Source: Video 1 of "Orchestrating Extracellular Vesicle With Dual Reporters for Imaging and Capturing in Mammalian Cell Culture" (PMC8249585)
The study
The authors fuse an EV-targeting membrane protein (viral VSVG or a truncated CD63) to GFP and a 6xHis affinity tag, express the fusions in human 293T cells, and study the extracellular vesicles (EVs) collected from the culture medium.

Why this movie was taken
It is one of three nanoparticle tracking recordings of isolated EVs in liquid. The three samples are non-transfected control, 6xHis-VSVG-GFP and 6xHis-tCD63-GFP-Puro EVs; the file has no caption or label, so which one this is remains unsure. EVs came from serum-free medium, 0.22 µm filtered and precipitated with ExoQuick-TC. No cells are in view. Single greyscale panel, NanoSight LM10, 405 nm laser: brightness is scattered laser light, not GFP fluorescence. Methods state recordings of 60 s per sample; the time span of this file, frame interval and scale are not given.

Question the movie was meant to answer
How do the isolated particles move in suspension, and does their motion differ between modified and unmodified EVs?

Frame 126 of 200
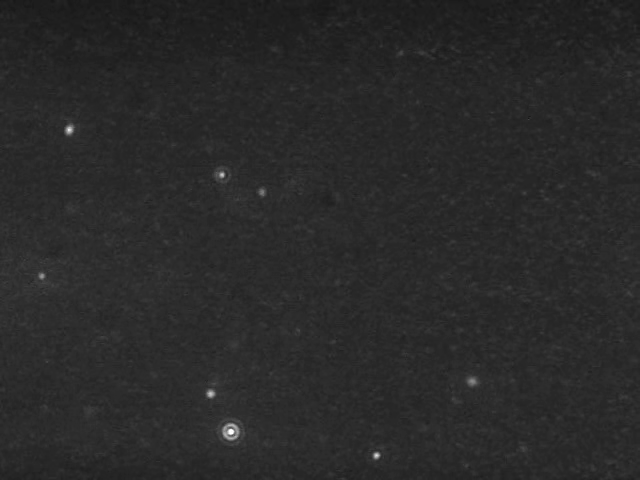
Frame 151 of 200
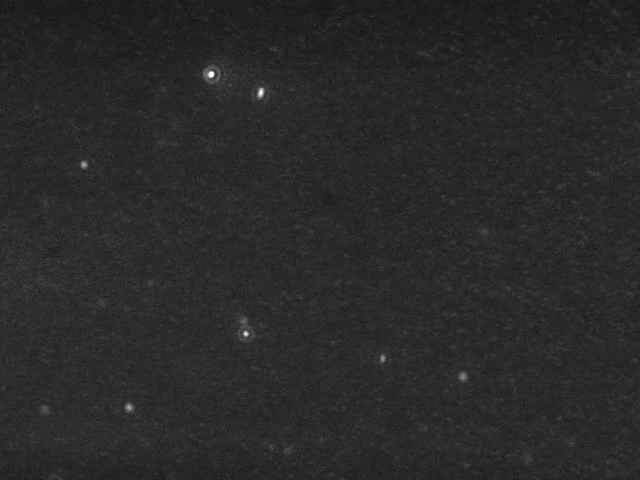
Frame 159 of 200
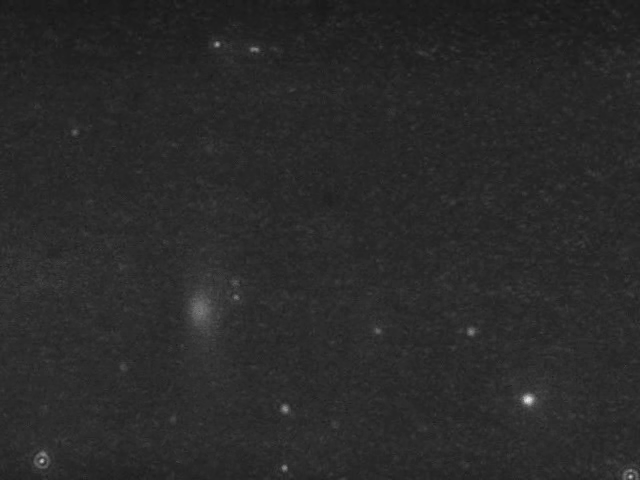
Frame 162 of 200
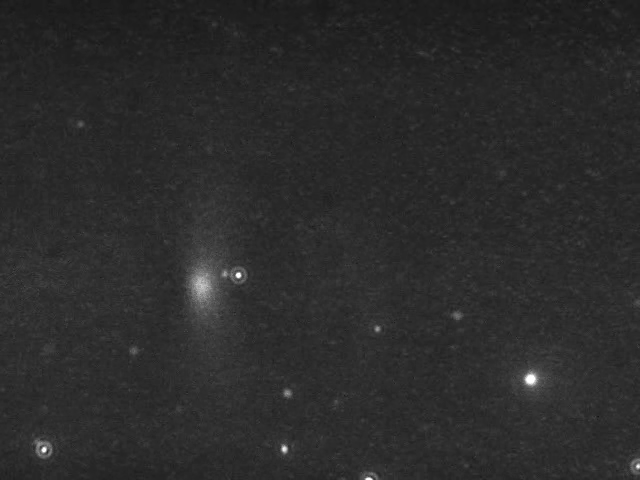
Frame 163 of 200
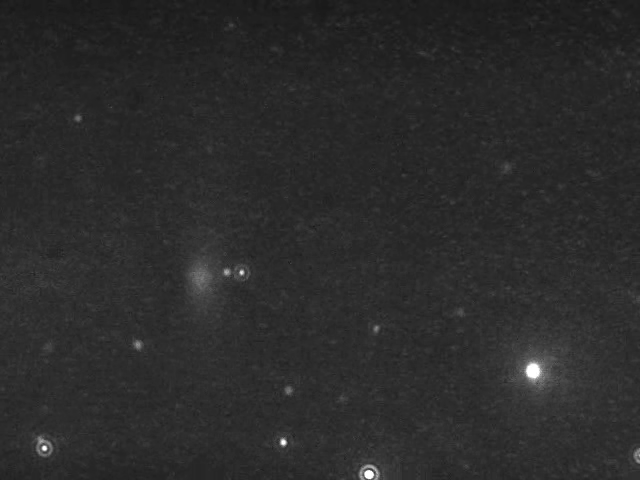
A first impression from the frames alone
One particle slows to about half its drift while its rings broaden, a within-particle sign of movement between flow layers. Frames: this particle enters with a tight ring and bright core and covers ground at near the typical pace until about frame 160. From about 173 to the end it moves at roughly half that rate, while its core fades and its rings become wider and more numerous (frames 177, 188-198). My rough contact-sheet reading puts the slowdown at nearly three times the scatter expected from the typical random step quoted in the notes. Known: rings usually widen with defocus, and chamber flow varies with depth. Inference: the particle diffused or was convected into slower liquid. The notes compare different particles, which can differ in size; here one particle seems to report both optical depth and speed, so ring width could serve as a depth gauge to correct NTA tracks for flow. The sharpest change overlaps the pair crossing, so an identity swap must be excluded.

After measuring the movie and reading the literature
A drifting particle slows; rings do not explain
One ringed particle in a vesicle-sizing movie drifts about 40% slower near the end, but for this particle alone random jostling could still give that, its main ring tightens rather than widens, and across 15 ringed particles the rings do not predict speed.

The decisive test, depth calibrated with beads and stepped focus, cannot be run here. The test that can be run, whether rings predict speed within other particles, came out against the claim.

The movie shows isolated vesicles scattering laser light as they drift up the field. One particle is said to halve its drift while its rings broaden, reporting depth and flow speed together.

It is one particle. It passes a compact neighbour closely, touching it in a few frames, but their order is preserved and I see no swap. An automatic linker confused them, so I tracked it with hand seeds.

It does slow: 4.16 px/frame before frame 165 and 2.53 after, while the field as a whole does not. Each random step is about 3 px. Allowing for the free choice of time, p = 0.09; a constant-drift simulation gives so low a ratio in 2.3% of tracks.

The ring half is largely wrong. The first ring is widest, 7.0 px, when the particle is fastest, and tightens to 6.0 px when it is slow. The core fades and light moves outward, so the eye sees more rings. An outer ring was already present at entry.

In the target alone, pattern follows speed closely (rho 0.94 for first ring, -0.89 for overall spread, six windows). Across 15 ringed tracks in three movies it does not (r 0.10 and -0.12, neither significant). This null has limited power, since most other particles changed pattern less. An earlier, coarser test without the target gave rho -0.47 for the first ring; it has the target's opposite sign and did not survive the later test.

Some evidence speaks against pure chance. Four of 33 long tracks, target included, slow this much, against 0.3 expected; one is poorly linked. A dim ringed Video3 particle about halves its speed, with near-constant rings. Velocity changes are over-represented, at p < 0.1 in 15 of 69 tracks. But they are nearly as common across the drift, 13 of 69, so they point to linking errors or general flow variation, not specifically to layers. Particles also differ persistently in speed.

The source paper reports only 'typical Brownian motion' without quantification, and Figure 4 shows histograms and stills. Ring radius as a calibrated depth gauge in flow is published.

Seen: one marginal slowdown and a changing pattern. Untested: depth, flow layer and cause. I favour chance or uneven flow with an unrelated defocus change, and give the depth reading for this particle about one in five; the useful NTA gauge is much less likely.

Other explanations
1. Diffusion into a slower flow layer, also changing the rings (about 22%). For: the target coupling above; persistent between-track speed spread beyond step noise (excess SD 0.93, 0.79, 0.66 px/frame, a check, automatic links); slow tracks recur. Against: no within-track coupling in 14 other ringed tracks; the Video3 track slows 4.2 to 1.4 px/frame with near-constant but dim rings (RMS 7.7-8.2). Inference: isotropic diffusion gives about 18-20 px rms depth wander in 35 frames, so halving needs steep shear or a wall.
2. Lateral or temporal flow variation unrelated to depth (about 22%). For: excess velocity changes in both axes; slower bands near the downstream edge. Against: in this movie the bands at y 80-240, where the target ends, average 4.5 px/frame; only one other window lay near it, at 4.7.
3. Whole-field slowing or dropped frames (about 2%). Against: field median 4.4-5.2 px/frame over frames 151-200.
4. Identity swap (about 2%). Against: checks.
5. Drag from the close neighbour (about 2%). Not tested; slow speed persists after separation.

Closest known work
Nearest: PMC4557086 (opened). Diffraction ring radius is calibrated to depth to track particles in microfluidic flow. Same: ring width as depth gauge for moving tracers. Differs: calibrated 1 um fluorescent beads, not vesicles in NTA.
PMC9246883 (opened): defocus pattern gives depth and a parabolic velocity profile; 3 um beads, reference library.
PMC6391534 (opened): first-ring distance with calibration curve named as an existing axial measure; about trapping.
PMC8478152 (opened): in NTA, in-plane drift is subtracted, but laser-driven out-of-plane convection cannot be corrected that way; no ring gauge in the passages read.
PMC9059655 (opened): speed distribution of tracked nanoparticles relates to the depth profile of flow; no ring readout in the passages read.
PMC11544927 (title and abstract only): three-dimensional interferometric nanoparticle tracking.
Left as new: only the use of rings to correct NTA tracks for flow, which this movie does not support.

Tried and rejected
Identity swap. Whole-field slowing. Position dependence. Pooled 16-frame windows: first-ring radius vs speed rho 0.64 in Videos 1 and 2 (p 0.007, 0.005), -0.06 in Video3, i.e. wider first ring = faster, opposite to the claim. By track: Video2 rho 0.89 (p 0.007, n 7), Video1 0.80 (n 4, n.s.), Video3 0.14 (n 10), pooled 0.40 (p 0.07, n 21); ring size also rises with brightness, so particle size is confounded. Within-track 16-frame test without the target: rho -0.47, p 0.005 for first ring, -0.34 (p 0.05) for dark gap and -0.39 (p 0.02) for core, the sign the claim wants; not reproduced by the 12-frame permutation test, and opposite to the target. Second-ring fits often sat on their search limit, unused.

